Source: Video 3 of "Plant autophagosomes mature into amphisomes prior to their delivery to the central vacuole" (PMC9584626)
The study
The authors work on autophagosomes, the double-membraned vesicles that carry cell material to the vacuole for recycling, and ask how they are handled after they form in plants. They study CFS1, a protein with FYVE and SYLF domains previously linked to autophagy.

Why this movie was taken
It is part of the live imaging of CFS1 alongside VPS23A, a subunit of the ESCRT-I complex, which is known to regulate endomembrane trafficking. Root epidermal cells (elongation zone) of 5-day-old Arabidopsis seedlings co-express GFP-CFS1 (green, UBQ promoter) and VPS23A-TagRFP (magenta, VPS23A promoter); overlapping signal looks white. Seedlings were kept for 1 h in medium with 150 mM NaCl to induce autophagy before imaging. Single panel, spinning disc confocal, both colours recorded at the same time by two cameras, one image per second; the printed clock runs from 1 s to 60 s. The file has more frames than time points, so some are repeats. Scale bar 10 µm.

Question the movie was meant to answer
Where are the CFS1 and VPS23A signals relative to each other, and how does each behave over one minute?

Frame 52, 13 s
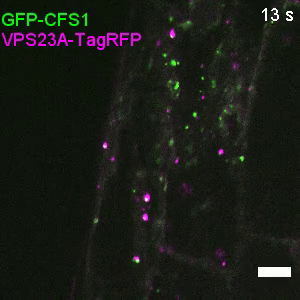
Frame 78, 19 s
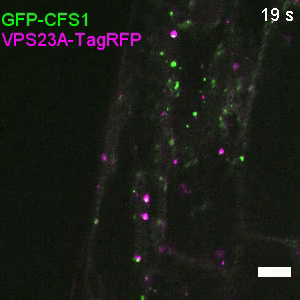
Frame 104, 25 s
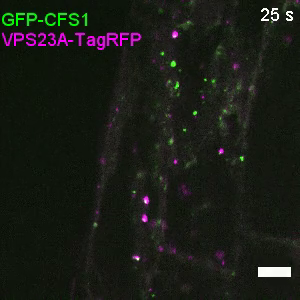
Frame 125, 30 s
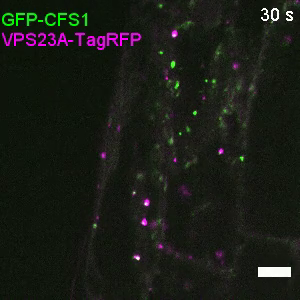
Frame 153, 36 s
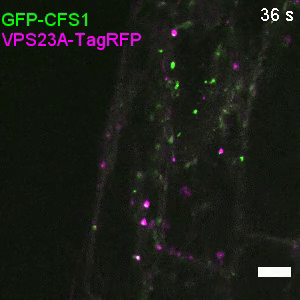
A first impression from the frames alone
A stationary VPS23A body gains a one-sided CFS1 cap. Seen: this body shows almost only VPS23A from 1 to about 14 s. A pale CFS1 overlap appears at about 16-25 s. From about 36 s to the end, a small CFS1 cap sits on one flank while the body barely moves. The notes stress bodies that lose CFS1 and do not mention this gain. Its cap lies on a different side from the offset in the two large bodies, so a fixed camera shift does not easily explain it. Inference: CFS1 may be recruited to a patch of an existing ESCRT-I endosome, or a small CFS1 compartment may dock there. Gain here alongside loss elsewhere would mean CFS1 occupancy is exchanged within tens of seconds. A pre-existing domain turning or coming into focus remains possible.

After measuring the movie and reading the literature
CFS1 cap is there from the start
A nearly still endosome that seems to gain a cap of the autophagy protein CFS1 already carries it on the same side in the first image; the spot mainly becomes sharper, with a small rise in total signal whose cause one image plane cannot tell.

Untested first: whether the change is focus, turning or recruitment needs registered z-stacks, which do not exist for this movie. What follows concerns one body of one.

The first reader saw a nearly still VPS23A endosome acquire a CFS1 cap after 14 s. The spot does become conspicuous: peak green doubles by 43 s while the immobile CFS1 neighbour fades. It does not newly arrive. Green sits on the same lower-left flank in the first image. Because the file stores colour at half resolution, I fitted both spots through a model of that coding: green was needed at 10 of 10 times, with 451-842 units in images 1-7 against 24-88 from simulated magenta-only bodies. The integral rose 626 to 879 by about 30 s and fell to 744; the spot narrowed 1.04 to 0.74 px; its offset stayed put. Simulations show the fit recovers such widths and integrals correctly.

I therefore favour an already attached CFS1 domain that sharpens in the plane. Fig. 7C makes a focus cause plausible: stepping through z takes another VPS23A body from little CFS1 to bright caps. Several results count against focus as the sole cause. Threshold-based width fell in 6 of 7 bodies checked, including a static one, so narrowing is not specific here and partly follows dimming. This body's magenta falls while green rises; in the 5 of 23 VPS23A-channel bodies with clear CFS1 gain, both rise. The early green rise is orderly. A real addition of up to 40% remains possible.

The argument about the cap's side was wrong: both large bodies are displaced down-left too, as are 22 of 27 other tracks. A camera shift may contribute, and two cameras were used. But it does not account for the cap: this body's 2.1 px offset exceeds 24 of 27 tracks, whose median is 0.74 px, and cell outlines give only 0.5 px. The cap is probably truly one-sided, as the paper shows for another body.

Loss elsewhere is common (9 of 23 bodies down), but this does not establish exchange: bodies move through a single plane and identity was not verified. Other movies lack VPS23A; their CFS1 rises (8 of 25, 4 of 12, 1 of 6) mostly accompany partner rises.

The source paper reports CFS1 on distinct regions of VPS23A bodies; Figs 8, 9 and S5 add no timing. The cap is therefore in print, and the gain, not plotted there, is unproven. Interest is low.

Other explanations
1) Modest real addition of CFS1 to the existing domain, about 18%. For: +40% despite a bleaching neighbour, not a fit bias, magenta not rising. Against: later decline; binned gain below cut-off; z not excluded. 2) Docking of a separate CFS1 compartment after 14 s, about 5%. Against: green present from image 1, no incoming spot seen, offset steady. A compartment docked before the movie remains possible under the main reading. 3) Codec bleed from magenta, about 4%. For: ring-shaped leak seen. Against: 24-88 units simulated against 451-890 measured. 4) Camera shift as sole cause of the cap's side, about 8%. For: 22 of 27 tracks share the direction; V1, V2, V4 have their own fixed shifts. Against: target 2.1 px against 0.74 px median; walls give only (+0.5,0) px. It does explain part of the offset.

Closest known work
Nearest: PMC9584626 (source, opened in passages): same pair of proteins, CFS1 on distinct regions of a VPS23A body; what is left as new is only an unproven rise of up to 40% over about 30 s on one body. PMC5561093 (opened, passages): CFS1 interacts with the ESCRT-I component ELC and marks a subset of ELC endosomes, few without CFS1; static in the passages read. PMC9663972 (commentary): could not be opened. PMC7017292: seen in search only. Searches in checks gave no time-resolved CFS1 recruitment to ESCRT-I bodies.

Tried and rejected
Plain channel sums (shared colour resolution and clipping leak magenta into green). Bilinear colour model (fit 203,697 against 98,872). Whole-field phase correlation for magenta (moving bodies dominate). A first cross-movie fit returned nothing. My own earlier claim that the one-sidedness is largely a common colour offset was withdrawn after the per-track count. Width narrowing as evidence specific to focus of this body was weakened after controls.

